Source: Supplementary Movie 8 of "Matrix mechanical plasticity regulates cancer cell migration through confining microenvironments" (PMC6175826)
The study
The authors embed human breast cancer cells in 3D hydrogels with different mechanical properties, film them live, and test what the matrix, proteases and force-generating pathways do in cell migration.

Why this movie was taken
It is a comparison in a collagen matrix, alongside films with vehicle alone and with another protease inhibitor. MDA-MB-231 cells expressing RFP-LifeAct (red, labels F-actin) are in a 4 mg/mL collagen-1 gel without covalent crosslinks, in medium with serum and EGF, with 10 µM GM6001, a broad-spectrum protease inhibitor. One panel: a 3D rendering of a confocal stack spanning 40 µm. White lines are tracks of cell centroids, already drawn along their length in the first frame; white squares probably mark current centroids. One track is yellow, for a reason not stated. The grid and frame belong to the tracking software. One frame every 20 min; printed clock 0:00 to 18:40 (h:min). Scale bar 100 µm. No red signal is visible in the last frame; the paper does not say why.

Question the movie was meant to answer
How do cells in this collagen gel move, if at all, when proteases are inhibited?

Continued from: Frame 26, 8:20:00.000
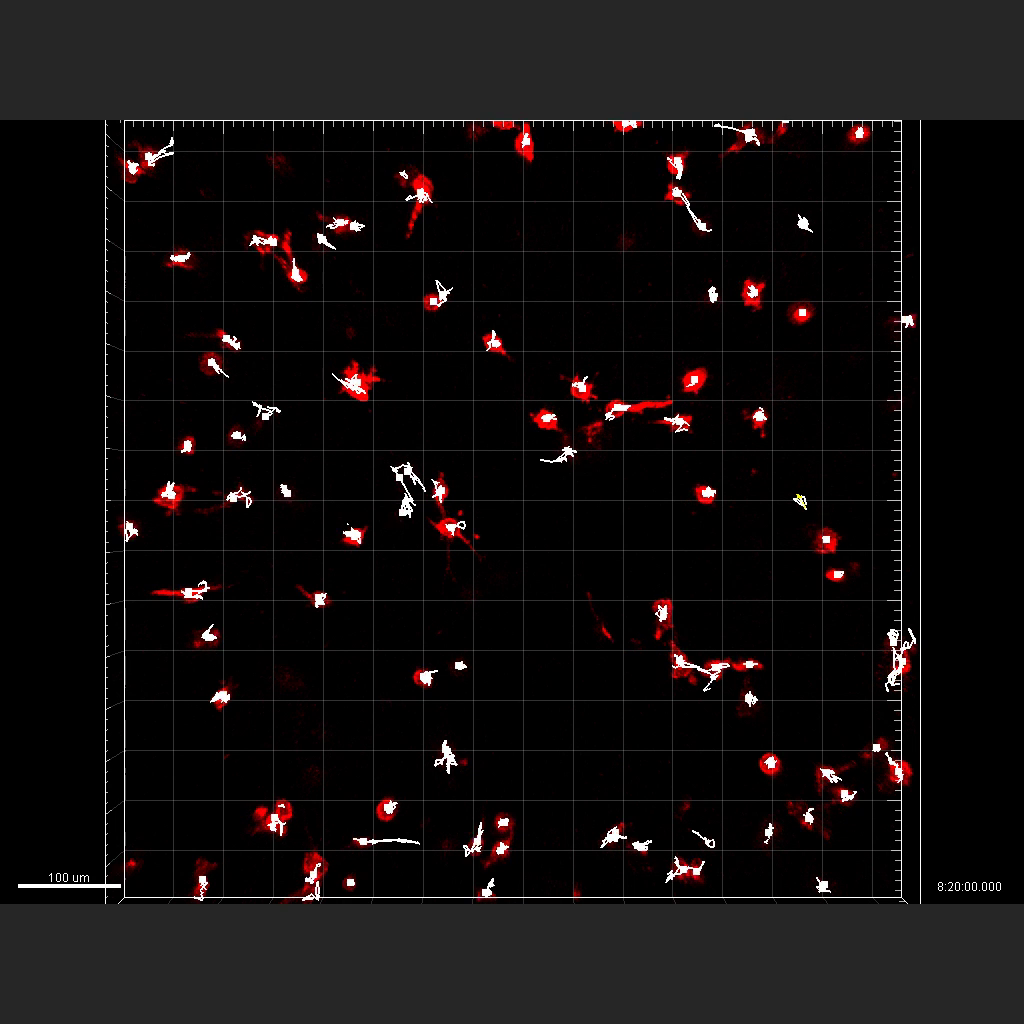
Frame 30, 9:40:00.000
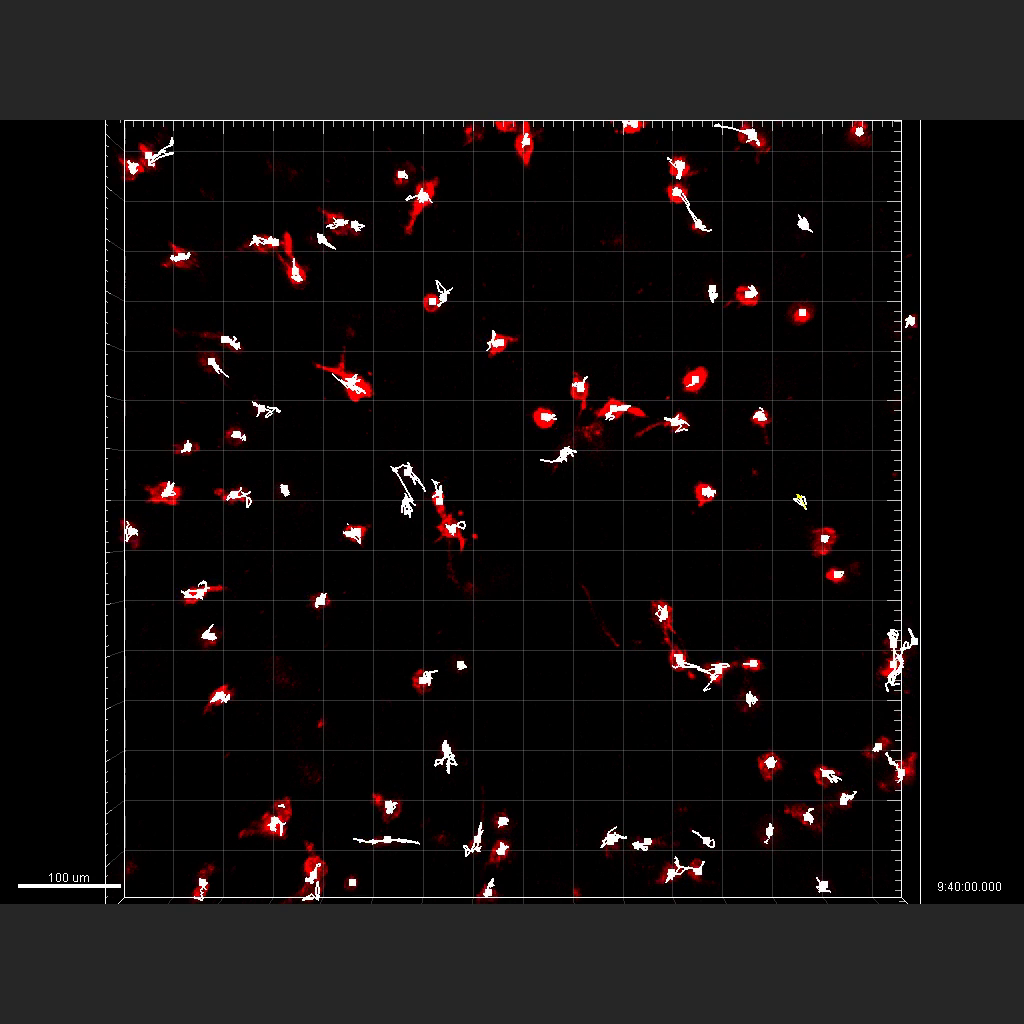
Most cells reassign their fronts rather than committing to one, so any traction keeps changing direction and their bodies gain almost no ground. The cell that had kept an arm of about 35–40 µm since 7:00 loses it within 20 min, and by 9:40 has a process of about 25 µm on the opposite side. Its body shifts less than 10 µm. Probably its adhesions failed and Rac-driven actin assembly then gained ground at the former rear, though LifeAct shows only the actin outcome. A cell with short spikes all round gathers them into a forked process of about 35 µm by 9:40, and a long process elsewhere shortens by about 25 µm over the full 80 min, which suits slow slippage or gathering of loose collagen.

One dim cell does migrate: its centroid advances about 23 µm along a nearly straight line, and a faint LifeAct-labelled body moves about 20 µm with it. At roughly 17 µm/h, this shows that a pore path and enough traction can exist with GM6001 present.

In the cluster, the thick arm narrows near its base while its far end rounds into a body about 16 µm across. It may be a fragment being pinched off or a cell squeezing along the arm; without a nuclear label the two look alike.

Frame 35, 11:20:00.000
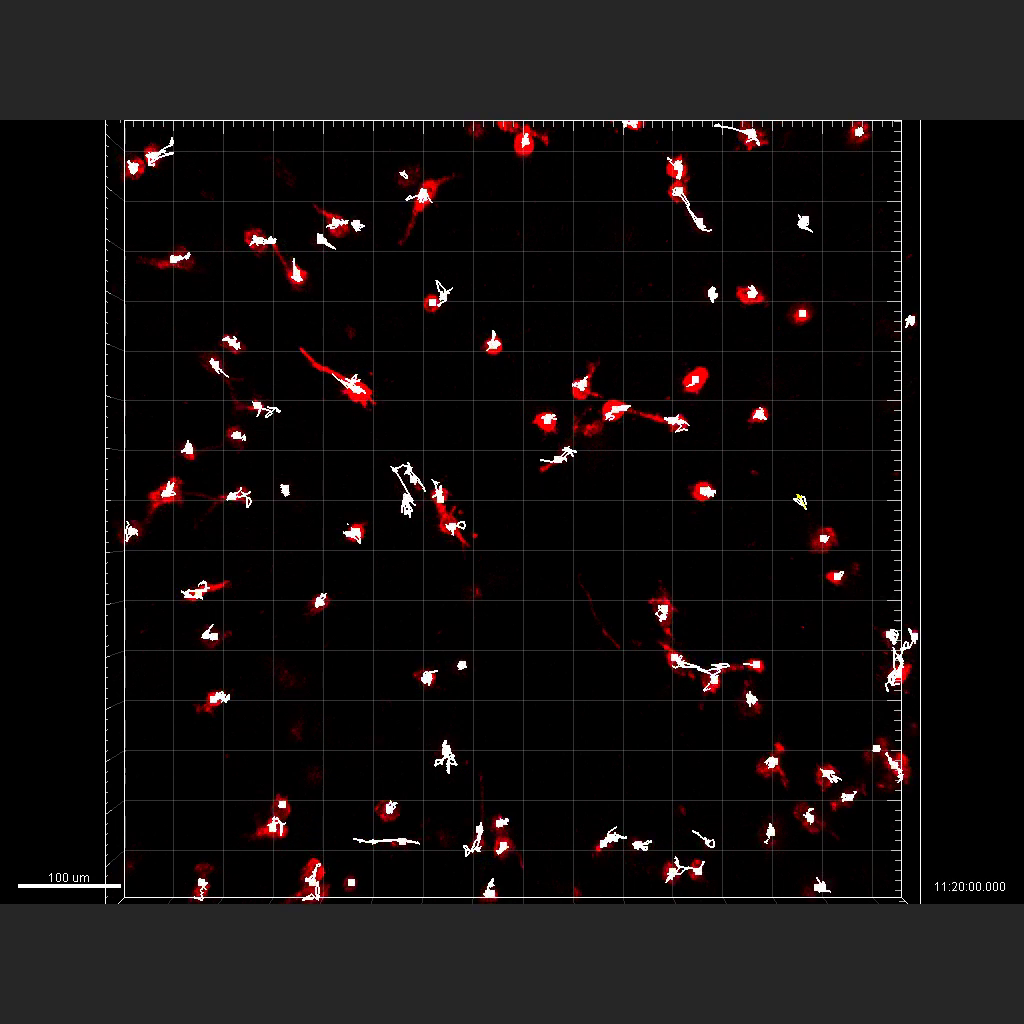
Some cells consolidate a single front here, yet their bodies remain parked. The cell that had gathered its spikes into a fork loses the side branch by 10:00, then lengthens the remaining arm to about 55 µm by 10:40 and largely keeps it. The body shifts only a few micrometres as a short rear tip appears. Stable polarity and outgrowth thus recur without translocation, again pointing to weak traction or a nucleus held by its pore. The dim migrating cell is the exception, advancing another 13 µm or so in the same direction, more slowly than before.

Another cell adds a process opposite its existing one; if both grip, their pulls would partly cancel. A third cell's arm straightens and reaches a neighbour by about 10:40, as that neighbour's own process disappears. They may be touching or pulling on shared aligned collagen, but overlap in depth could look identical.

Elsewhere, a broad lobe thins to a strand by 10:40, perhaps because cytoplasm withdraws while the tip remains attached, and a spiky cell rounds up in place.

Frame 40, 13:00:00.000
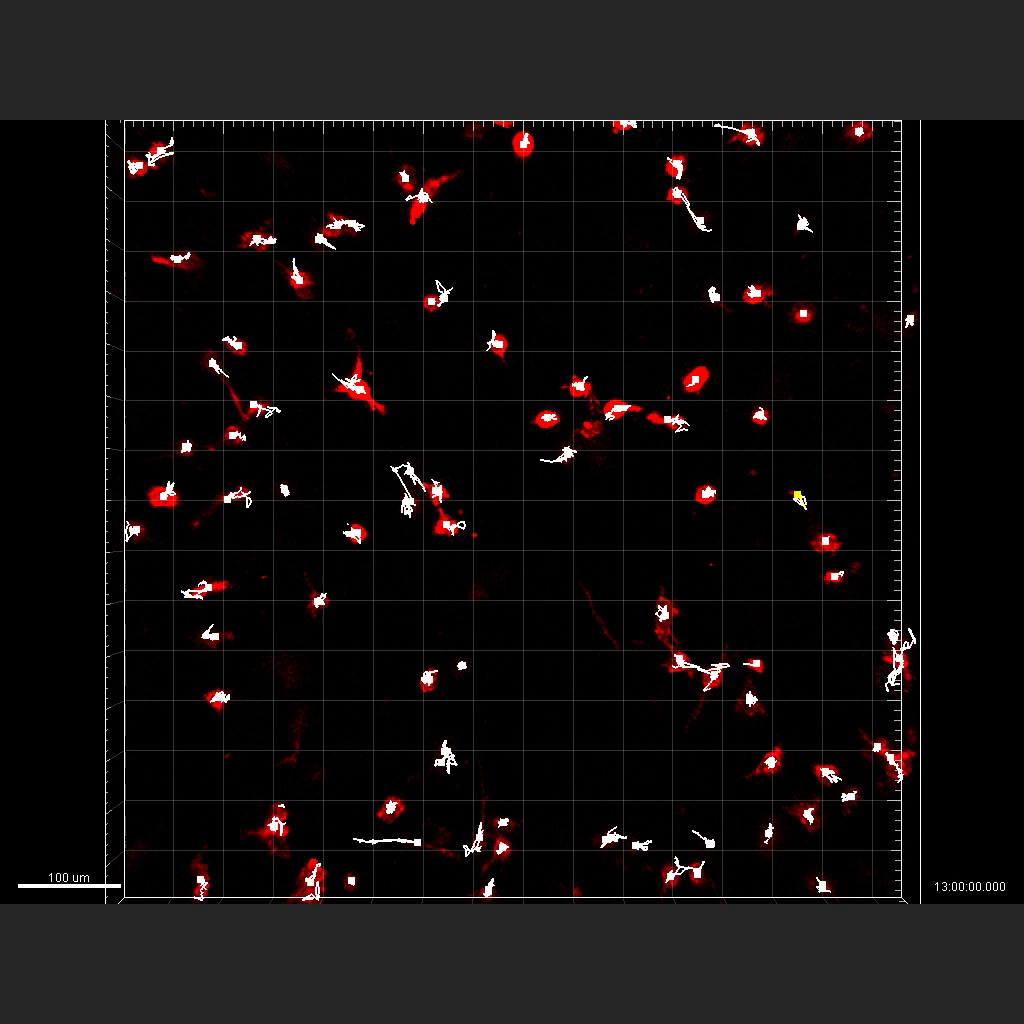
The cells rebuild their fronts along new axes, often by contraction of an old arm rather than by movement along it. The cell that had consolidated an arm of about 55 µm bends and splays its tip at 11:40, then shortens the arm by about half by 12:00. By 13:00 it has one arm of about 30 µm turned away from the old direction and another at the former rear, yet its body shifts only a few micrometres. Loss of grip at the old front probably freed actin assembly for other sites.

Another cell shortens a process from about 40 to 20 µm while thickening it, as if cytoplasm is packed into a contracting arm. A third goes from a forked process to a single thin one by 12:40, then loses it within 20 min. The strand linking two neighbours parts near one of them by 12:40, and the longer piece then thickens and draws back toward the cell that had extended it, as a tensed arm would after losing its hold.

The dim cell keeps migrating, about 15 µm further. In the cluster, the last visible link to the rounded arm end is gone by 12:20, leaving a separate LifeAct-positive body about 40 µm from its cell.

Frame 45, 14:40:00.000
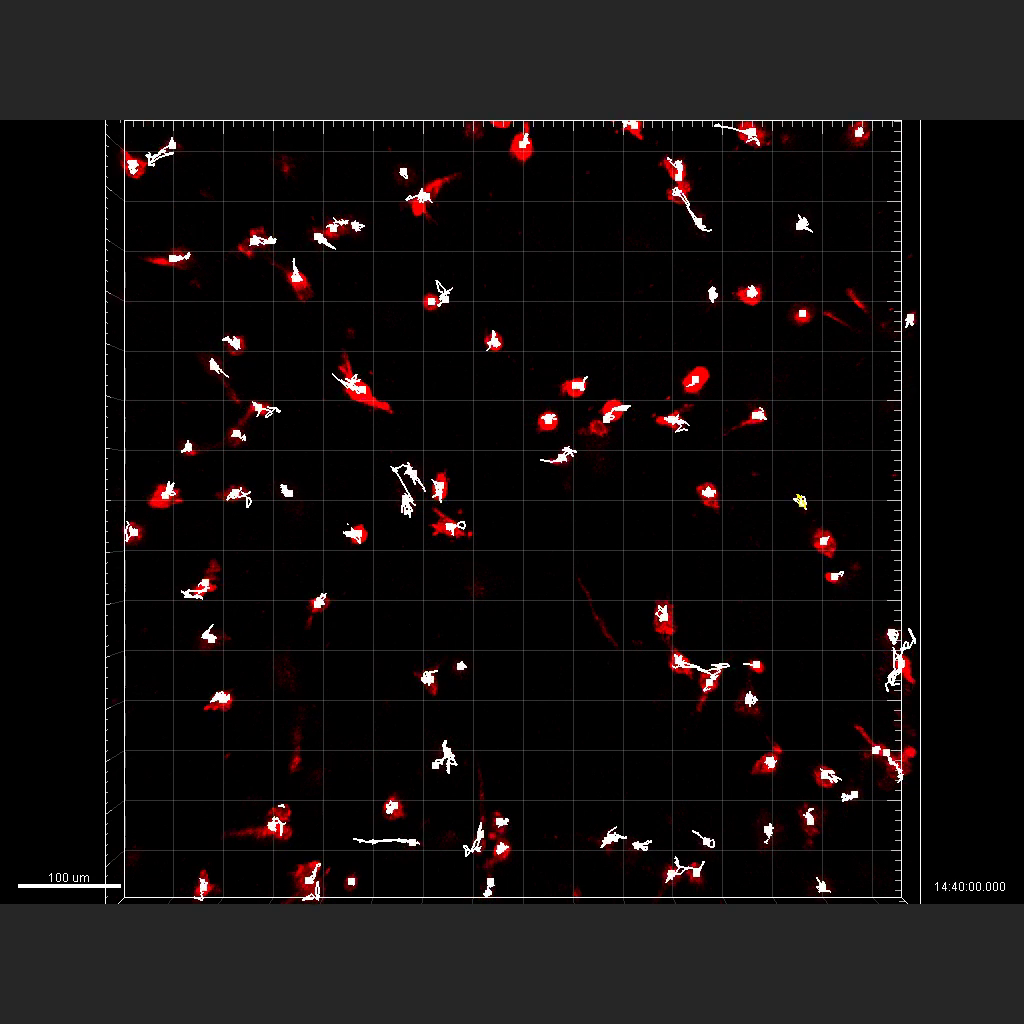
The cells still swap fronts without moving their bodies. One two-armed cell loses an arm of about 30 µm between 13:20 and 13:40, while its other arm lengthens from about 30 to nearly 40 µm by 14:00. By 14:40 that arm is shorter and thicker, and thin processes have regrown on the abandoned side. Renewed outgrowth there could follow the old path, since GM6001-treated cells may still have left displaced fibres or an open channel, but the unlabelled collagen leaves this a guess. The body stays within a few micrometres.

Actin assembly remains vigorous late in the film: a previously rounded cell grows an arm of about 30 µm, mostly after 14:00, and another builds a broad process of roughly 50 µm by 14:40, neither advancing. Two bright strands also emerge without visible bodies, probably processes from cells outside the imaged depth, so they are not evidence of migration.

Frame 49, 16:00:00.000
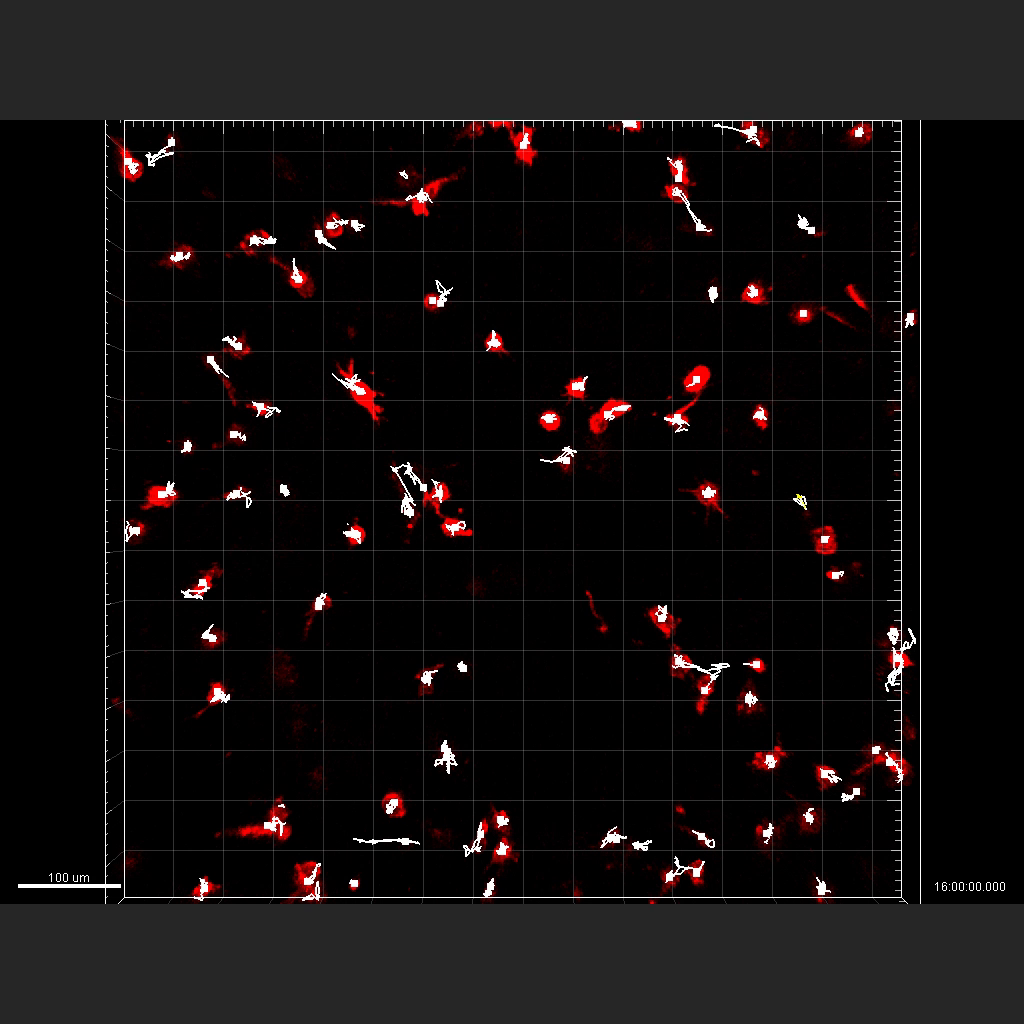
The cells can now build a second front without giving up the first, so a dominant protrusion does not always suppress its rivals. One cell keeps an arm of about 40 µm and, from about 15:20, grows another on the other side, reaching about 40 µm by 16:00 at roughly 0.5 µm/min. Its body stays put; if both arms grip collagen, their pulls would partly cancel.

Other fronts fail quickly. A rounded cell elongates and projects a thin tip of about 30 µm by 15:40, then draws it into a blunt lobe by 16:00. Another loses a process of about 30 µm between 15:20 and 15:40 and rounds up in place, while a compact cell sprouts several thin spikes. These opposite changes argue against a population-wide loss of contractility or actin assembly.

A strand joins two neighbours by 15:40, though contact remains uncertain in this projection. One dim cell's centroid jumps about 20 µm onto the edge of a brighter neighbour at 15:00 and returns 20 min later, further evidence that some track length comes from switching between cells.

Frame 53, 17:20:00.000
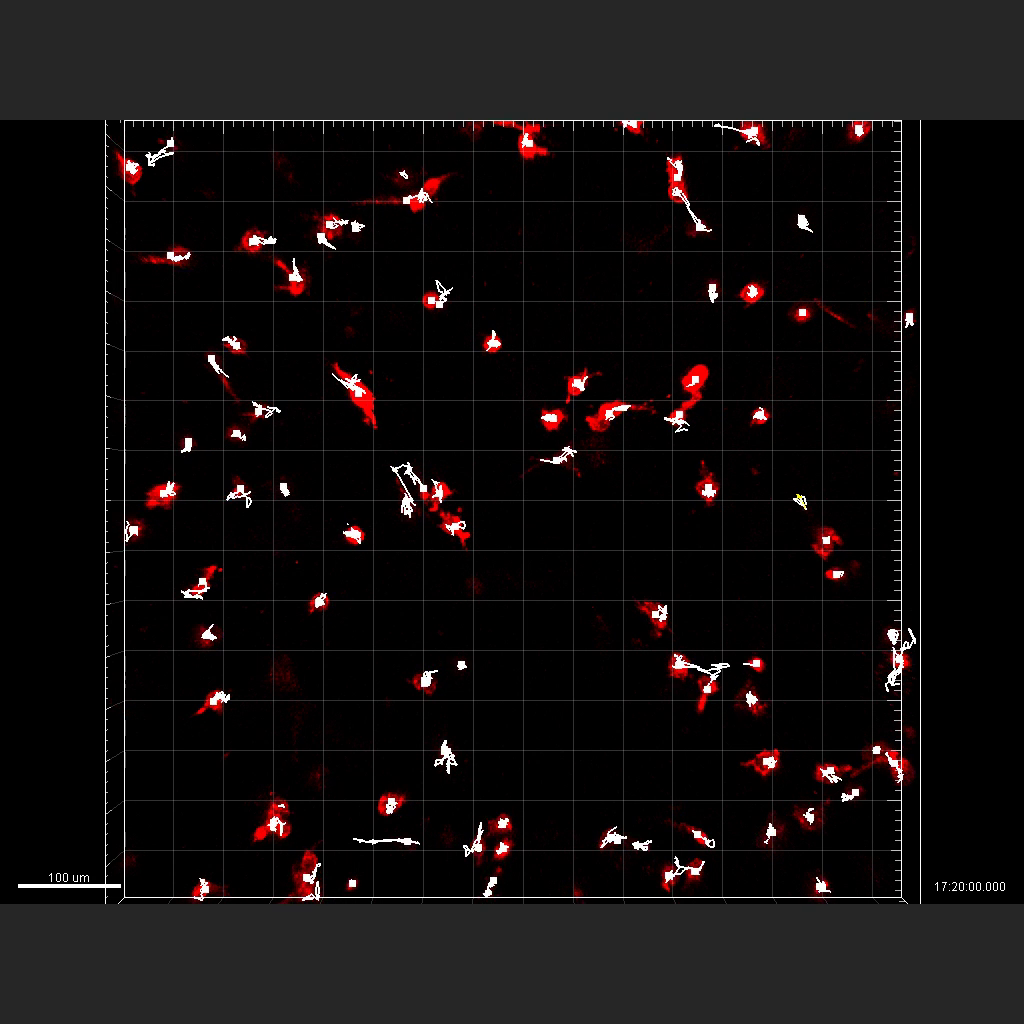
The cells again lose fronts faster than those fronts can carry them, with the actin machinery still active after 17 h. One broad process of about 50 µm is intact at 16:20 but mostly drawn in by 16:40, leaving a blunt lobe beside an almost stationary body. Another cell's thin process of about 35 µm shrinks away over the hour, whereas a third, nearly compact before, grows one to about 35 µm by 17:20.

The two-armed cell now shows unequal arms. One stays long and thin; the other shortens and swells next to the body by 17:20. Cytoplasm has probably been pushed or drawn into it, but without a nuclear label this cannot be called the start of translocation.

A spindle-shaped cell fans out several tips at 16:20, then loses most side branches and becomes smoother, still in place. Pruning probably concentrates actin assembly and adhesion along one axis, yet an ordered bipolar shape does not free it.

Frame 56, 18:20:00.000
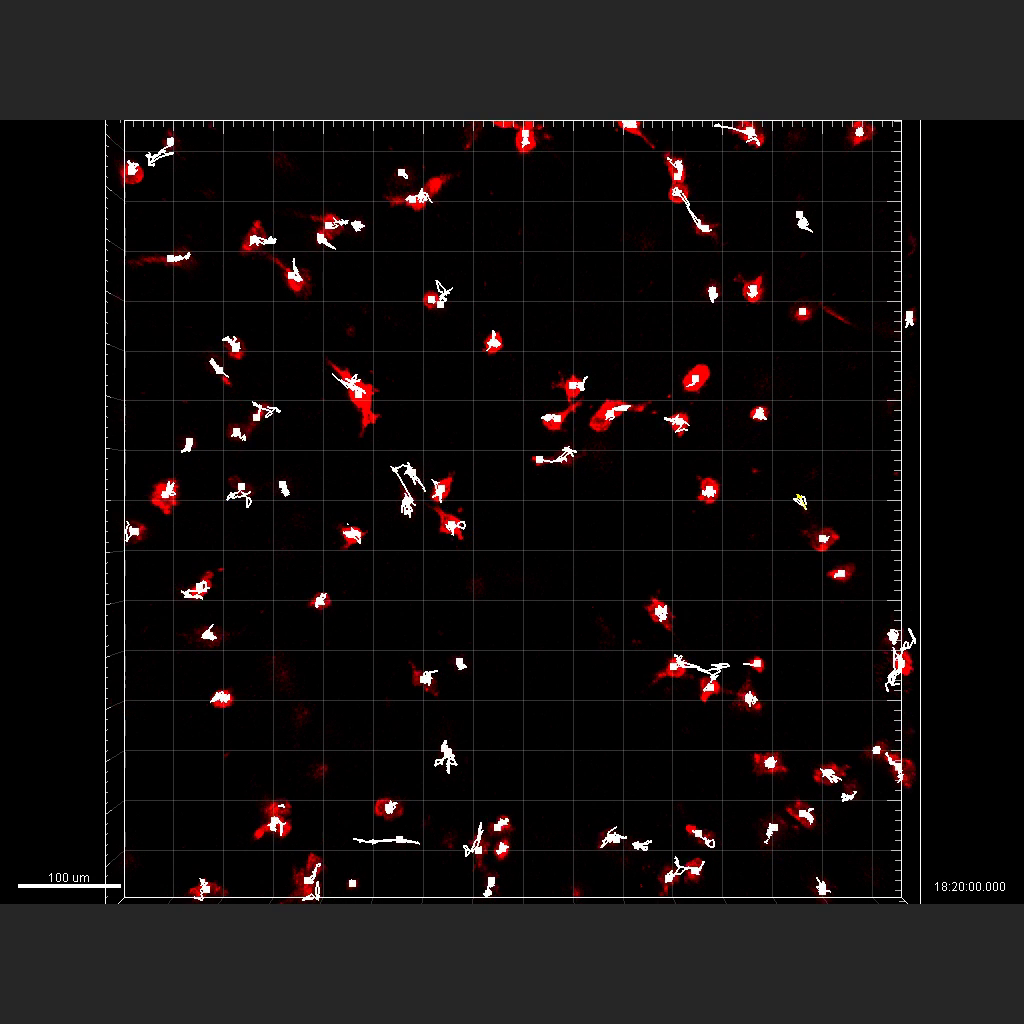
The cells keep breaking down fronts and links to neighbours, and losing them still does not release the bodies. The two-armed cell draws in its long thin arm, from about 55 µm to roughly 35 µm by 17:40 and to a blunt lobe by 18:00. Its swollen opposite arm is now the main one, yet the body does not slide toward it, so the lost arm was probably not what held the cell back. This fits a nucleus held by its pore or weak grip in the remaining arm.

The strand between two neighbours breaks by 17:40 and is gone by 18:00. The neighbours compact without moving apart, so it probably carried little tension, or the surrounding collagen holds them.

Actin outgrowth continues: another cell sends a process of about 20 µm toward a neighbour by 18:00. One dim cell's marker moves about 17 µm along its process over the hour, and LifeAct brightens beneath it, but the original body stays just as bright. The marker has therefore probably shifted onto an actin-rich part of the process; true advance of the cell is less likely.

